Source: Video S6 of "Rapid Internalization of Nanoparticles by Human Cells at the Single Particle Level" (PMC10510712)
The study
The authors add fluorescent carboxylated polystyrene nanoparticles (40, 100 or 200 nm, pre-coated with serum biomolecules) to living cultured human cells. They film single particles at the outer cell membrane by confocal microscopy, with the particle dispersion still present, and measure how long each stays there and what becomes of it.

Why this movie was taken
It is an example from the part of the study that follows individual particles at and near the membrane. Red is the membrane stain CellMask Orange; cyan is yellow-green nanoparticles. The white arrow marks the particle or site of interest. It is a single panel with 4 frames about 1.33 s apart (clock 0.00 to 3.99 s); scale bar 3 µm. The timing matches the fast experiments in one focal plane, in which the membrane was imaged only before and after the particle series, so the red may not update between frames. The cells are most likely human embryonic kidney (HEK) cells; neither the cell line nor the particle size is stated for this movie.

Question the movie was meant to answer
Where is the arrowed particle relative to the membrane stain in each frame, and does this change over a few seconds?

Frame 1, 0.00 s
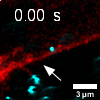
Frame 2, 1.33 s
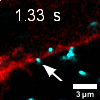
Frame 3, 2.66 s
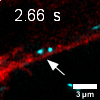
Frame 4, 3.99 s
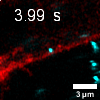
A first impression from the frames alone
Apparent crossing of the membrane band within one 1.33 s interval, nearly perpendicular to the edge. Frames show: a compact particle overlaps the outer margin, about 0.3 µm to the medium side of the stain peak. One frame later that site is empty and a particle lies about 0.6 µm cell-side, a step of roughly 1.1 µm. If this is one particle, the cell took it across its edge faster than clathrin-mediated uptake usually allows. That would point to a faster route, direct passage, or motion over or under the edge. Inference: no wrapping, vesicle or simultaneous membrane image is seen, so the crossing is apparent only. It is still the central event of the clip.

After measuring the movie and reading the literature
Bead seems to cross cell edge in 1.33 s
In one event, a fluorescent bead touching a cell's edge is followed 1.33 s later by a bead about two-thirds of a micrometre inside that edge, which the authors already publish as fast uptake but which four flat images with a frozen membrane picture cannot prove.

The film holds one event, in one movie, at one cell edge. The tests that would prove entry were not recorded: a membrane image at the same moment, depth, and a sign of enclosure.

What is seen is clear. In frame 2 a compact bead lies about 0.26 µm to the medium side of the stain peak. In frame 3 that site is empty and a compact bead lies 0.66-0.75 µm to the cell side. The step is 1.12 µm, 0.92 across and 0.64 along the edge, so less perpendicular than first described. Both sites are dark in frame 1, and the inner one again in frame 4. A neighbouring bead stays put. The red image is frozen, as Methods explain.

That the two spots are one bead, that it is enclosed, and by which route, is inferred. One bead is favoured because new in-focus beads on the cell side are rare: one in about 40 µm² over three frames, or roughly 0.026 expected within the 1.4 µm linking limit. That figure rests on the event itself in a chosen clip. Several measurements do not help: brightness is saturated, free beads elsewhere are as small, and still or slow beads are almost as slanted by scanning. A bead on, over or under a sloping edge stays open: weak stain lies at the inner site, as along the whole edge, faint streaks cross the cell side, and Figure 4 shows a 100 nm bead running several micrometres along a membrane in seconds.

Of five other movies, one shows a crossing in one interval. In Video S4 the bead jumps about 0.8 µm in 1.25 s and is followed for seven more frames, though it later runs along a stained border. S5 shows entry over about 4 s. The other three are too slow to test it.

The source paper already prints this event: Figure 5a shows the frames and 5b a 720 nm separation, read as likely true entry. It reports fast uptake in HEK cells and in 14 events in MDA-MB-231 cells. It argues against direct passage, since cold cells show no beads inside, and favours an endocytic event already under way. A review I opened agrees that Hek293 cells show little fast endophilin uptake.

I give true fast uptake about 45%, edge motion 30%, two beads 20%. What remains is a modest caution, not a new finding.

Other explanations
(1) One bead moving on, over or under a sloping cell edge without entry, about 30%. For: red at C is 34 versus 18 deep in the cell and 0.3 in medium; faint cyan streaks cross the cell side in 3 of 4 frames (frames 2-4), with a fainter haze visible in frame 1; z resolution 350 nm; C vanishes; Figure 4c,d shows fast travel along a membrane. Against: stain at that depth is similar all along the edge (median 31), so no local fold is shown, and edge half-widths of mostly 0.2-0.4 µm do not reveal a special slope. The 720 nm lateral offset does not measure height. (2) Two different beads, about 20%. For: free beads turn over completely between frames; B and C appear once each. Against: C is the only new in-focus cell-side spot in about 40 µm² over 3 new frames, or roughly 0.026 expected within the linking half-disc. That rate rests on the event itself and on a selected clip; over the 123 plotted 100 nm fast events (93 desorptions, 30 uptakes) it would allow about 3 chance pairings, an extrapolation. (3) Same bead, free in bulk medium, about 2%: modelled 3.6% to stay within 1.12 µm, 0.24% if also in focus. (4) Direct passage through the membrane, about 1%: S8 at 4 °C shows no beads inside in 2 of 2 cold example images, and most internal beads have Nile red membranes (text). These are fixed-population tests and do not test this bead. (5) New clathrin pit started by the bead, about 1%: too fast. (6) Drift or display artefact, about 1%.

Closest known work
Nearest: PMC10510712 (opened), the same event and same reading; nothing is left as new beyond the caution that lateral distance from a frozen membrane image does not exclude a bead above or below the edge. PMC7319585 (opened): fast endophilin uptake is triggered in a few seconds, but Hek293 show little of it; no bead tested here. PMC2592694 (opened): dengue particles mostly join pre-existing clathrin pits, the same idea, but clathrin overlap averages 83 s, far slower. PMC4273230 (not opened, listing only): live imaging of nanoparticle binding and uptake. The paper's reference 31 was not found.

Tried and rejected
Scan slant as a sign of free diffusion: still or slow spots are nearly as slanted. Compactness as proof of binding: medium spots in S4 are as small. A special red structure at C: red at A is the same (33 versus 34). A special edge slope: not seen. Field drift and display artefact: excluded by A and by the red comparison. Chance rate: only rough. My earlier draft said S4 was followed for 8 more frames; the count is 7 after the first inside frame.

